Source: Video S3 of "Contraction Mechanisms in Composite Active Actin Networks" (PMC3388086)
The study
The authors mix purified proteins, with no cells, to ask how the type of actin crosslinking protein affects what myosin-II motor filaments do to an actin network. They compare fascin, which makes bundles of parallel filaments, with cortexillin-I, which links filaments in mixed orientations, and with both together.

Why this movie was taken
It shows the cortexillin-I mixture at microscopic scale and low actin concentration. The sample is 3 µM actin and 0.1 µM myosin-II (both rabbit skeletal muscle) with 1 µM Dictyostelium cortexillin-I, ATP and an ATP-regenerating system, in a sealed chamber. Only actin filaments are labelled, with Alexa Fluor 488-phalloidin; cortexillin-I and myosin-II are not visible. The blue-green to yellow tones are probably a display colour scale for brightness. Each frame is an average-intensity projection of a 50 µm deep confocal stack, so material can also move in or out of the imaged depth. Single panel; the opening frame carries a title card and logo. The printed clock ends at 50:05, probably min:s. Scale bar 100 µm.

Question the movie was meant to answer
How is the labelled actin arranged in this mixture, and how do its arrangement and movement change over time, if at all?

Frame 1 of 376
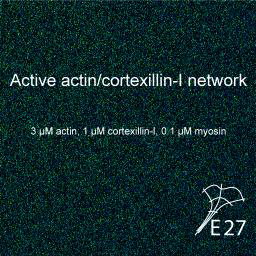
This is a stripped-down contractile system: actin filaments, myosin-II motors and the crosslinker cortexillin-I, with ATP continually regenerated. From other work, skeletal myosin-II assembles into bipolar filaments whose heads walk toward actin barbed ends, so one motor filament can slide two actin filaments past each other. Sliding alone mostly rearranges filaments. For contraction to spread, crosslinks must carry tension between them, yet too many can make the network too stiff to yield. Cortexillin-I, a dimer that in *Dictyostelium* works in the cell cortex and cleavage furrow, joins filaments at mixed orientations, giving motors antiparallel pairs to pull on. With about one cortexillin-I per three actins, the experiment asks whether myosin can gather this actin into larger structures, and whether those keep moving or stall.

At this moment the actin appears dispersed. The phalloidin signal is faint and grainy throughout, with no bundles, clusters or cleared zones behind the title, so neither crosslinker nor motor has yet built anything large enough to see. Much of the grain is probably detector noise, and averaging through 50 µm would hide single filaments or a fine mesh. The frame therefore cannot tell short, separate filaments from an already connected fine network, and one still cannot show whether motors are pulling.

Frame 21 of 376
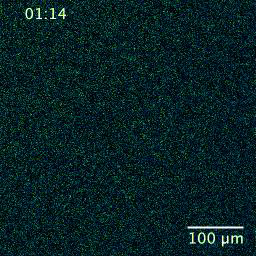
The actin remains dispersed through the first 74 seconds on the clock: the phalloidin signal is still grainy, no brighter spots build up, and its faint texture neither sharpens nor moves, so that texture is probably an imaging pattern rather than growing clusters. The overall signal dims by a little over a tenth, by bleaching or by assembly too fine to resolve.

That argues against a fast, large-scale collapse. From other work, unloaded skeletal myosin slides actin at micrometres per second, so motors pulling in concert would have had time to gather filaments over tens of micrometres. Probably any sliding is still local and uncoordinated, with filaments, motors and cortexillin-I forming small assemblies below what this projection can resolve. Alternatively, crosslinks may already hold a fine mesh too stiffly for the motors to deform. The images cannot separate these, and a uniform mesh could even shift without showing it, because it offers no landmarks to follow.

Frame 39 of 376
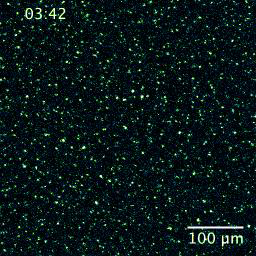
The dispersed actin is now condensing into many separate small clusters. The first faint foci of phalloidin signal stand out at about 2:00 to 2:30, and by 3:42 bright foci a few micrometres across, roughly 10–20 µm apart, fill the field while the signal between them dims. That loss suggests each focus gathers filaments from its own surroundings, rather than clusters merely sinking into the imaged depth. Several foci brighten nearly in place, and no inward sweep or long bundles appear, so contraction is local.

Probably myosin filaments pull nearby actin together and cortexillin-I holds what they gather, with too little connection between neighbourhoods for tension to spread. This weakens the earlier idea of a mesh too stiff to deform. The delay may reflect filaments still polymerising and crosslinking before motors can gather them. Crosslinker-driven aggregation without motor work is also possible; this movie has no myosin-free control.

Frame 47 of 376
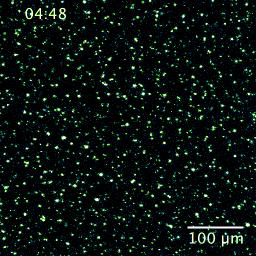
The actin keeps condensing into separate clusters, and the pool between them is nearly used up. Over these 66 seconds the foci brighten by roughly 40% while the haze around them loses more than half its signal and looks almost black. Part of that darkening could come from display scaling. Many bright foci can be followed throughout, and they grow without long-range convergence of more than about 1%, so each still draws mainly on its own neighbourhood. At least one loose, branched clump appears to tighten into a compact spot within about 30 seconds, which fits filaments being pulled inward by myosin and held by cortexillin-I, though adhesion and crosslinking alone could also compact it.

Most foci also shift together by about 4 µm in the same direction, and at the same time the sides of the field draw about 1% closer. A shared shift suggests slow bulk flow or stage drift, but a moving stage cannot bring the sides together. That small convergence may be tension passing through links too sparse to see, or a converging flow. It is not yet evidence of particular clusters pulling one another together. Whether they will merge now depends on such links, or on chance encounters.

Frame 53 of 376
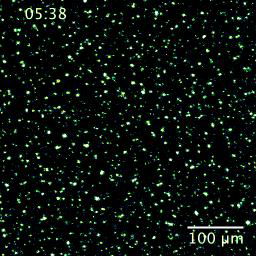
The actin stays divided into many separate clusters, and gathering has slowed: over 50 seconds the clearest foci keep their identity and change little in size, while the faintest specks and remaining haze thin out further. Most of the filaments visible in this projection are probably already bound into clusters, leaving motors little free actin to reel in. Display scaling could exaggerate the darkening.

Most traceable foci, large and small, again shift the same way, by about 3 µm, while near neighbours nearly keep their spacing. That favours slow bulk flow or stage drift over clusters hauling on each other. The two sides of the field do still draw together by a little under 1%, which drift alone cannot do, so a sparse, unseen mesh under weak tension, or a converging flow, remains possible. A few close neighbours look elongated or touching, but I cannot follow a clear merger among them. Myosin may still be working inside each cluster, but without visible bridges it has little to pull on between them, so local condensation has not yet become strong network-wide contraction.

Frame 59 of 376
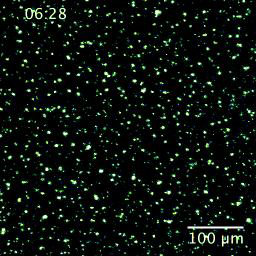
The actin stays partitioned into separate clusters, but some are still remodelling internally. Over these 50 seconds, several elongated or double clumps a few micrometres long round up into single compact spots while distant neighbours nearly keep their spacing. This is the clearest sign so far of touching clusters coalescing. Myosin probably draws in filaments shared by adjoining clumps and cortexillin-I holds them, though adhesion alone could also fuse them.

Not every clump tightens. One initially compact clump becomes dimmer, branched and looser over successive moments, and stays that way. Motors may be pulling its filaments apart or breaking weak crosslinks, but it could also have rotated or partly left the imaged depth. Clusters are therefore probably not fixed end products.

The shared drift is now only about 2 µm, and the slight drawing-in of the field is weakening, to about half a percent along one axis. The joining seen so far is between clusters that touch or nearly touch; no bridges are visible that would carry tension farther.

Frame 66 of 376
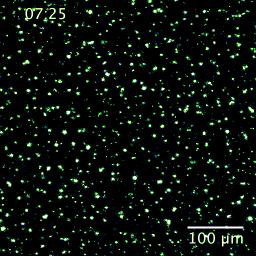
Actin clusters keep coalescing with near neighbours, while the population as a whole stays divided. One loose patch of dim specks, about 15 µm long, draws into a brighter, smaller two-lobed clump by about 7:01 and stays that way. A nearby loose group joins into one elongated body over the same period, and another elongated clump forms from adjacent spots near the end. These steps take seconds to tens of seconds.

Myosin filaments probably reel in actin shared by adjoining clumps, with cortexillin-I holding the joined mass. Sticky collisions followed by slow rounding would look similar, and brightening could include material entering the imaged depth. One large compact cluster becomes double-lobed, by partial separation or simply rotation, so rearrangement may not all be inward.

Widely spaced clusters move only a few micrometres, and the field as a whole draws in by less than half a percent. Merging therefore remains short-range, and still no visible bridges carry tension across the field.

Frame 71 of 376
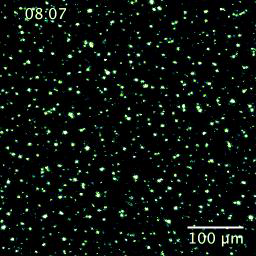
Neighbouring actin clusters keep coalescing, and single steps can now be timed. One loose group, roughly 20 µm across, draws into a bright, elongated, lobed body within about 25 seconds, then holds that form through 8:07. Close by, a branched clump rounds into one compact spot over a similar time, and a string of specks joins into a curved strand about 15 µm long. The phase of fast gathering followed by a pause fits myosin reeling in shared filaments until cortexillin-I links resist further shortening, though adhesion or reorientation within the projected depth could give similar shapes.

Proximity does not guarantee fusion: a two-lobed body beside the first one stays separate, and a patch of dim specks elsewhere remains loose. Probably some neighbours lack shared filaments, or lie at different depths. Distant clusters shift only a micrometre or two and do not converge, so merging is still local, slowly coarsening the population without network-wide contraction.

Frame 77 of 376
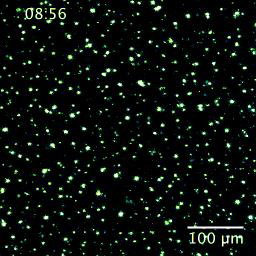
Myosin is probably now pulling separate neighbours together, not only rounding up clusters that already touch. A short chain of actin clusters, with its main members almost 20 µm apart, closes from both ends by about 8 µm in the first 8 seconds. It is one body by about 8:23, then stays compact. At roughly 1 µm/s, this approach is too fast for passive diffusion of clusters this size, and local flow should have carried the surrounding clusters along too, but they barely move. Thin actin links, too faint for this projection, probably transmit the pull, so contraction now reaches beyond clusters that touch.

Gathering elsewhere is slower: a loose string becomes a branched clump over about 30–50 seconds, and a curved strand some 25 µm long shortens into a compact mass. Yet a small cluster beside the fused chain stays separate, a dim patch remains loose, and distant clusters do not converge. Connections therefore probably form local patches, giving coarsening without network-wide contraction.

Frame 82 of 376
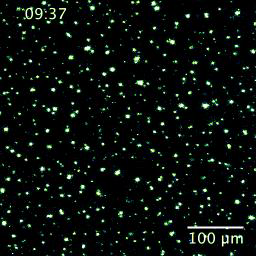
Myosin probably keeps pulling near neighbours together, and one pair repeats the fast approach seen earlier. Two actin clusters about 12 µm apart halve their separation in 8 seconds, are one body by 9:13, and then hold that compact form through 9:37. The approach of nearly 1 µm/s, while distant clusters barely move, again fits thin, unseen actin links carrying tension, rather than diffusion or bulk flow. Yet a third cluster about 15 µm away does not join, so the pull follows particular connections rather than distance alone.

Elsewhere another close pair becomes one elongated body, a large cluster gathers nearby spots into a branched clump, and a dim patch tightens into a brighter spot. Remodelling also runs the other way: one compact bright cluster becomes smaller and irregular, and another dims into a loose string. Motor-driven rupture of weak crosslinks could do this, as could rotation or movement in depth. Coarsening continues, still without convergence across the field.

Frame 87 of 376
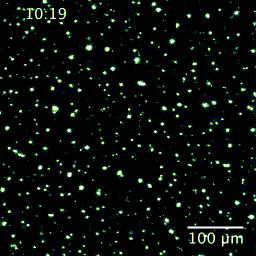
Myosin is probably still pulling linked actin clusters together, and one chain now shows the tension passing along it. Its three members span about 28 µm and hardly move until about 9:54. The first two then travel several micrometres toward the third, nearly keeping their own spacing. By 10:19 the middle and far members have joined, leaving two bodies about 16 µm apart. The first follows the second without closing on it, as expected if a thin, unseen actin link tows it. The wait before moving could be a link forming, or motors accumulating enough force to yield crosslinks.

Elsewhere, three close spots become one lobed clump within about 8 seconds, then round up more slowly. A loose patch tightens into a compact cluster yet stays separate from its bright neighbour. Another chain draws into a strand roughly 15–20 µm long, possibly exposing a bridge. Conversely, two small clusters give way to a dim, loose patch, by rupture or movement in depth. Distant clusters still do not converge, so contraction remains confined to local linked groups.

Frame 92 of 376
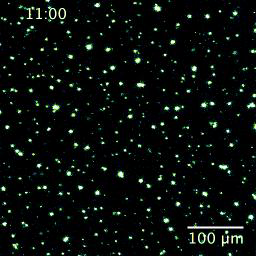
Myosin probably still reels in linked neighbours, and here fast fusion contrasts with an approach that stalls. Two actin clusters about 15 µm apart become one elongated body within the first 8 seconds, then stay compact through 11:00. Another pair, 17 µm apart, takes about 24 seconds to join and then shortens. A loose group of specks roughly 20 µm across holds its spacing until 10:43, then gathers into a lobed clump by 10:52. The varied timing suggests each group depends on its own links and motors.

Elsewhere, two clusters close from about 28 to 19 µm in 16 seconds, one absorbing a small spot between them, then stop without fusing. Perhaps their link broke, or motors linked the spot to only one cluster.

Another cluster fades to a dim, loose patch, by rupture or movement in depth. Distant clusters still do not converge: the actin keeps coarsening through separate local contractions.

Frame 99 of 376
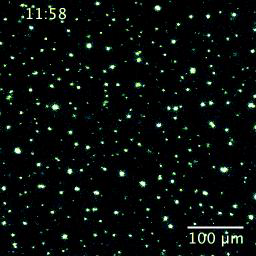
Myosin probably keeps gathering linked actin in separate bursts, joining some neighbours while similarly spaced ones stay apart. A three-member chain about 20 µm long and a distant pair about 16 µm apart hold their spacing until 11:25. By 11:41 each is one body, and both stay compact through 11:58. This delayed closure, near 1 µm/s for the pair, again fits tension building until weak links yield, or a link newly forming. A small cluster beside a large elongated one instead creeps inward from about 14 to 9 µm before being absorbed by 11:50, perhaps against more resistance.

Two other pairs, about 15 µm apart, remain separate throughout, so distance still does not predict fusion; some may lie at different depths. Elsewhere, two neighbours close from about 19 to 12 µm without joining. One compact cluster dims into a loose patch, by rupture or movement in depth. Distant clusters still do not converge, so each merger leaves fewer, larger clusters with wider gaps for any later link to span.

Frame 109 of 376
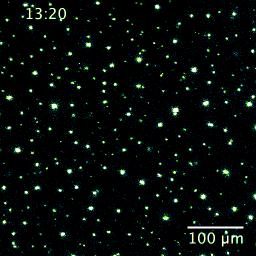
Myosin probably goes on reeling in linked neighbours, and one merger shows how the pull is shared. A large actin cluster and a small one, about 20 µm apart at 12:39, are in contact 8 seconds later and one body by 12:56, so they closed at about 2 µm/s. The large one shifted roughly 7 µm and the small one about 12 µm to meet it. Mutual approach, with the smaller member moving farther, fits a tense, unseen actin link pulling equally on both against unequal drag.

Mergers also follow in sequence: a close triplet fuses by 12:39, then a neighbour about 18 µm away holds still until 12:56 and closes to touching within 8 seconds, staying as a lobe.

Some pairs were merely late. One, 15 µm apart at 11:58, creeps to about 10 µm by 13:04 and fuses by 13:20, so earlier separation need not have meant no link. One large compact cluster becomes ragged at the end, by loosening or rotation. Distant clusters still do not converge; coarsening stays local.

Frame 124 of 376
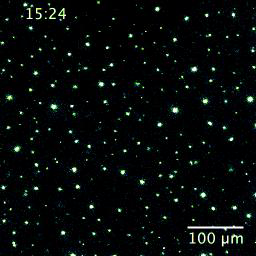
Myosin probably keeps gathering linked neighbours, while some large actin clusters now drop out of view. A pair about 20 µm apart is touching by 13:29 and one body by 13:37, both members having moved inward, so closure reaches about 1.6 µm/s. At another site a pair about 14 µm apart is touching by 13:37, lobed at 14:02 and compact from 14:26. The filaments thus come together quickly and then round up more slowly, probably as cortexillin-I links in the joined mass resist and rearrange. One double-lobed cluster also rounds up by 13:37.

The opposite fate is clearer than before. One large, ragged cluster tightens and stays bright through 15:08, yet 8 seconds later only a dim, diffuse patch remains, about 7 µm away, with no neighbour visibly gaining its actin. Rupture should leave scattered debris, and bleaching should be gradual, so a jump out of the imaged depth seems more likely. Passive drift or diffusion would carry so large a cluster away more slowly, so it was perhaps pulled by an unseen partner.

Distant clusters still hold their spacing, so coarsening remains local.

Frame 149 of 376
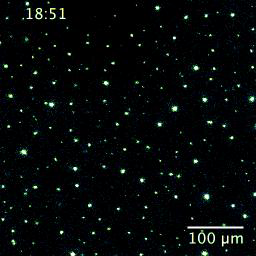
Myosin probably still reels in linked actin clusters, now joining members across gaps of about 30 µm, wider than most earlier pairs. In one sequence, two small clusters 23 µm apart become one brighter body by 16:14. It keeps its distance of about 34 µm from a large neighbour until 17:37, closes to 20 µm in the next 8 seconds, is nearly touching 8 seconds after that, and has fused by 18:10. That is close to 2 µm/s. The large cluster moves about 12 µm and the smaller about 21 µm, again consistent with a shared pull against unequal drag. The long pause and then fast closure suggest that a link formed late, or that motors built tension until crosslinks yielded.

Another large cluster slowly draws to about 26 µm from a neighbour it began about 30 µm from, then the two join within about 25 seconds by 18:01. A further neighbour about 20 µm from a large cluster also appears to be absorbed, by 17:45. Yet a small cluster beside another large one approaches from 25 to about 12 µm, with reversals, without fusing, and a close triplet remains separate.

Most other clusters keep their positions, and some fade, perhaps leaving the imaged depth. Fewer remain, but coarsening is still local.

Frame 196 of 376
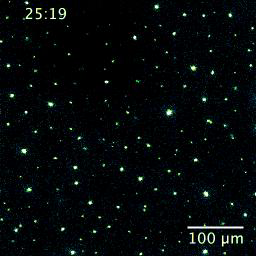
The contractile system is slowing: over six and a half minutes I can follow only a handful of fusions, while most actin clusters stay within about 5 µm of where they were. Yet myosin probably still bridges wide gaps. Two large clusters 39 µm apart start closing at about 19:07 and shorten the gap steadily, at about 0.8 µm/s, until they are one body at 19:57, both having moved; it stays compact through 25:19. Elsewhere a pair about 16 µm apart at 19:40 forms an elongated strand by 19:57 and one compact spot by 21:03, as if a tense actin link were shortening. A third pair, about 22 µm apart at 21:19, is one elongated body 8 seconds later. Another group, roughly 18 µm across, waits until after 23:07 and fuses by 24:13.

Most other clusters have probably lost partners, links or active motors. They also jitter far less: a typical cluster now wanders only 1–2 µm in three minutes, against 5–6 µm at around nine minutes and about 6 µm expected for a free particle of this size in water. Growth alone cannot explain that, so clusters may have settled on and stuck to the chamber floor, or be held by a residual mesh. Holding them apart would also slow merging. A touching pair stays two-lobed throughout, so contact alone does not guarantee rounding up. One compact cluster loosens into two dim specks from about 22:09, by rupture or rotation, and a large one near the field edge gives way to haze, probably leaving the imaged depth. Many small specks fade, so bleaching or depth loss may exaggerate coarsening.

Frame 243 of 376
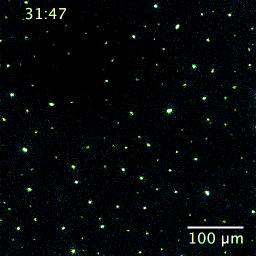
Myosin probably remains active after half an hour, but reaches ever fewer actin clusters. Two well-separated clusters about 39 µm apart hold their spacing until 30:57, then close to 8 µm in about 16 seconds and are one elongated body by 31:22, having moved about 14 and 25 µm. The gap shrinks at up to about 2.6 µm/s, as fast as any closure before it, so the slowdown more likely reflects scarce partners or links, or clusters stuck in place, than exhausted motors.

Another pair closes in stages: about 27 µm apart at 27:31, 16 µm at 28:12, still about 15 µm past 30:24, and fused by 31:30. Probably an unseen actin link shortens, stalls against resisting crosslinks, then yields. Alternating runs and stalls are also known from active actin/fascin networks, where the stalls are put down to crosslinks (PMC3162599). A nearer pair joins by 26:25, and a close two-lobed pair becomes one spot, so some lingering contacts were only delayed.

Gathering does not always leave a brighter cluster: one bright spot vanishes beside a dim neighbour, leaving only a hazy patch, by loosening or movement in depth. A large cluster near the field edge also disappears. Most others keep their spacing, so contraction remains sporadic and local.

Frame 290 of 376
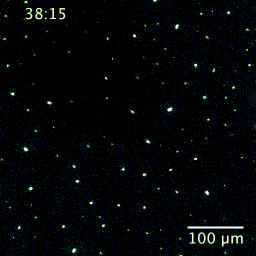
Myosin probably still shortens unseen actin links between a few clusters, and one pair shows that a long approach can be made of short bursts. A small cluster and a larger one start about 44 µm apart at 31:47. They draw from 42 to 27 µm between 32:03 and 32:20, hold near 25 µm for about a minute, close to 13 µm between 33:26 and 33:51, creep to 9 µm, and are one body by 34:48. Both move along the line joining them, the smaller one much farther. The fastest step is about 1 µm/s, and the stalls between steps probably mark crosslinks that resist until they yield, or a link that slips and catches again.

A second pair holds about 22–24 µm until 33:59, closes to about 9 µm by 34:24, stalls there past 37:09, and is one body by 37:25. Its smaller member does most of the moving, again as if motors met crosslinks that later yielded.

Several small clusters disappear without visible partners, by unseen merging, loosening or movement in depth. Yet two bright neighbours hold about 27 µm throughout, and most others barely shift, so missing links, or adhesion that holds clusters in place, still keep contraction local.

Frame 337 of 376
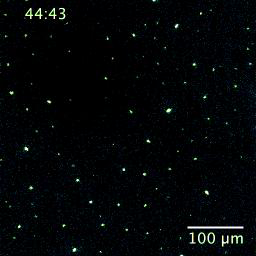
Contraction has become rare: I can identify only one probable fusion in six and a half minutes, and most actin clusters, including large ones, stay within a few micrometres of their positions. In that pair, two clusters hold about 23 µm apart through 39:54. The larger blurs into a diffuse patch at about 40:19, probably by shifting in depth, and at 40:52 the two are still about 25 µm apart. Eight seconds later they are one short, branched strand, which rounds into a single body by about 41:25. The closure is close to 2 µm/s, so the few links that remain are still pulled hard, probably by active myosin. The largest cluster nearby also jumps about 7 µm by 39:21, then moves partway back, as if an unseen link pulled it and then slipped or broke.

Disappearance now outnumbers merging. One of the two neighbours that stayed 27 µm apart dims almost in place from about 42:39 into a faint patch, while the other gains no obvious actin, and a bright cluster near the field edge stays bright to 44:02 and is gone by 44:18. Loosening or movement out of depth fits better than fusion. Probably few clusters remain linked or free to move, rather than myosin having stopped.

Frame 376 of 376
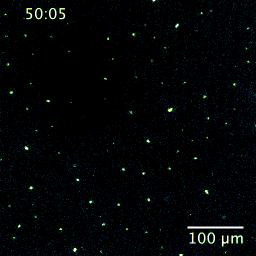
Myosin probably still works near the end of the recording, but on very few actin clusters. A bright cluster and a small speck, 37 µm apart at 44:43, are 13 µm apart 8 seconds later and one body by 44:59. Both moved along the line between them, the speck farther. Two dim specks about 29 µm apart hold until 46:38 and have met between their old positions by 46:55. Both closures approach 3 µm/s, at least as fast as any seen earlier, which again fits an unseen actin link under tension and argues against failing motors.

Another cluster holds until 49:32, then jumps about 14 µm in 16 seconds with no visible partner, and recoils by about 8 µm before the movie ends. It was probably pulled by an unseen link that then slipped or broke, with something elastic drawing it back. One bright cluster fades in place by 48:17, more likely by loosening or leaving the imaged depth than by fusion.

Most clusters barely move, wandering less than 1 µm in three minutes. Dispersed actin has therefore condensed and coarsened into isolated foci, never contracting as one network, probably because too few links survive between them and because something holds them in place.

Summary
Myosin-II probably pulls actin filaments together while cortexillin-I holds what it gathers, but tension seems to spread only through local links. Actin stayed dispersed for about two minutes. From about 2:00–2:30 it condensed into many foci, roughly 10–20 µm apart by 3:42, as the haze between them faded. The field drew in only slightly, by about 3% along one axis and less along the other, up to 7:25. Touching and nearby clusters then coalesced, from about 5:40 onward. From about 8:00, separated clusters closed on each other at 1–2 µm/s, while distant clusters barely moved. Partners often both moved, usually the smaller one farther, as expected if an unseen actin link pulled both against unequal drag. By 16–20 minutes, pairs joined across 30–39 µm. Bright clusters fell from about 650 at 5 minutes to about 210 at 15 and 55 at 50, and typical nearest-neighbour spacing grew from 11 to about 40 µm. Mergers became rare, yet gaps of 29–39 µm still closed after 30 and 44 minutes, at up to nearly 3 µm/s. Scarce links, or clusters held in place, therefore explain the slowdown better than exhausted motors. Lasting clusters lost about half their signal after 18:51, so bleaching, with loosening and movement in depth, also removed clusters from view. At 50:05 sparse, isolated foci remained.

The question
The labelled actin begins without resolved structure (frames 1–21), condenses into separate foci (39–53), and coarsens by local mergers into fewer, widely spaced clusters (59–196). Late movement is sporadic (243–376). No strong field-wide contraction or persistent bundle network appears; strands are few and usually shorten into compact bodies.

The movie answers the question clearly for arrangement and visible movement, and partly for mechanism. Averaging through 50 µm hides fine filaments and depth motion, so initial connectivity and the proposed links remain unseen. Companion movies help. At 10 µM actin, the same cortexillin-I and myosin draw a droplet's network into one mass within about two minutes, while myosin without crosslinker does not contract it. At 3 µM actin, fascin gives long bundles, and the fascin–cortexillin mixture far larger clusters. Too little connection at low actin concentration therefore probably keeps contraction local here. None is a myosin-free or uncrosslinked sample at this concentration, so condensation and fusion cannot be assigned to one protein.

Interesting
1. Clusters approach across up to about 40 µm with no visible bridge, in steps of many micrometres when a typical 8-second shift is under 1 µm. Neighbours within about 40 µm also wander partly together, while those beyond 100 µm hardly do. Thin actin tethers could transmit myosin's pull, though fluid coupling could add to the shared wandering. I am confident of directed attraction, less of its carrier. High-resolution imaging, laser cutting and blebbistatin could test this.

2. Approaches alternate bursts with stalls: one pair holds near 16 µm from 28:12 until past 30:24, then fuses by 31:30, and another crosses 44 µm in three bursts. One cluster jumps 14 µm, then recoils 8 µm. Motors may build tension until cortexillin-I links yield or slip, or a new link may form. In active fascin networks, runs and stalls are likewise put down to motors and crosslinks (PMC3162599). The pauses are clear; the cause is uncertain. Faster imaging with labelled myosin and varied cortexillin-I could distinguish these.

3. Clusters lose their freedom to wander. Typical displacement over about three minutes falls from 5–6 µm near nine minutes, about that of a free particle this size, to 1–2 µm by twenty minutes and under 1 µm at the end. Most clusters followed without a break from 18:51 to 50:05 end within about 10 µm of where they began, much of it shared drift. Settling and adhesion to the chamber surface, or a residual mesh, may hold them and oppose merging. The immobility is clear; what holds them is not. Unprojected stacks, passivated surfaces and tracer beads could locate the anchor.

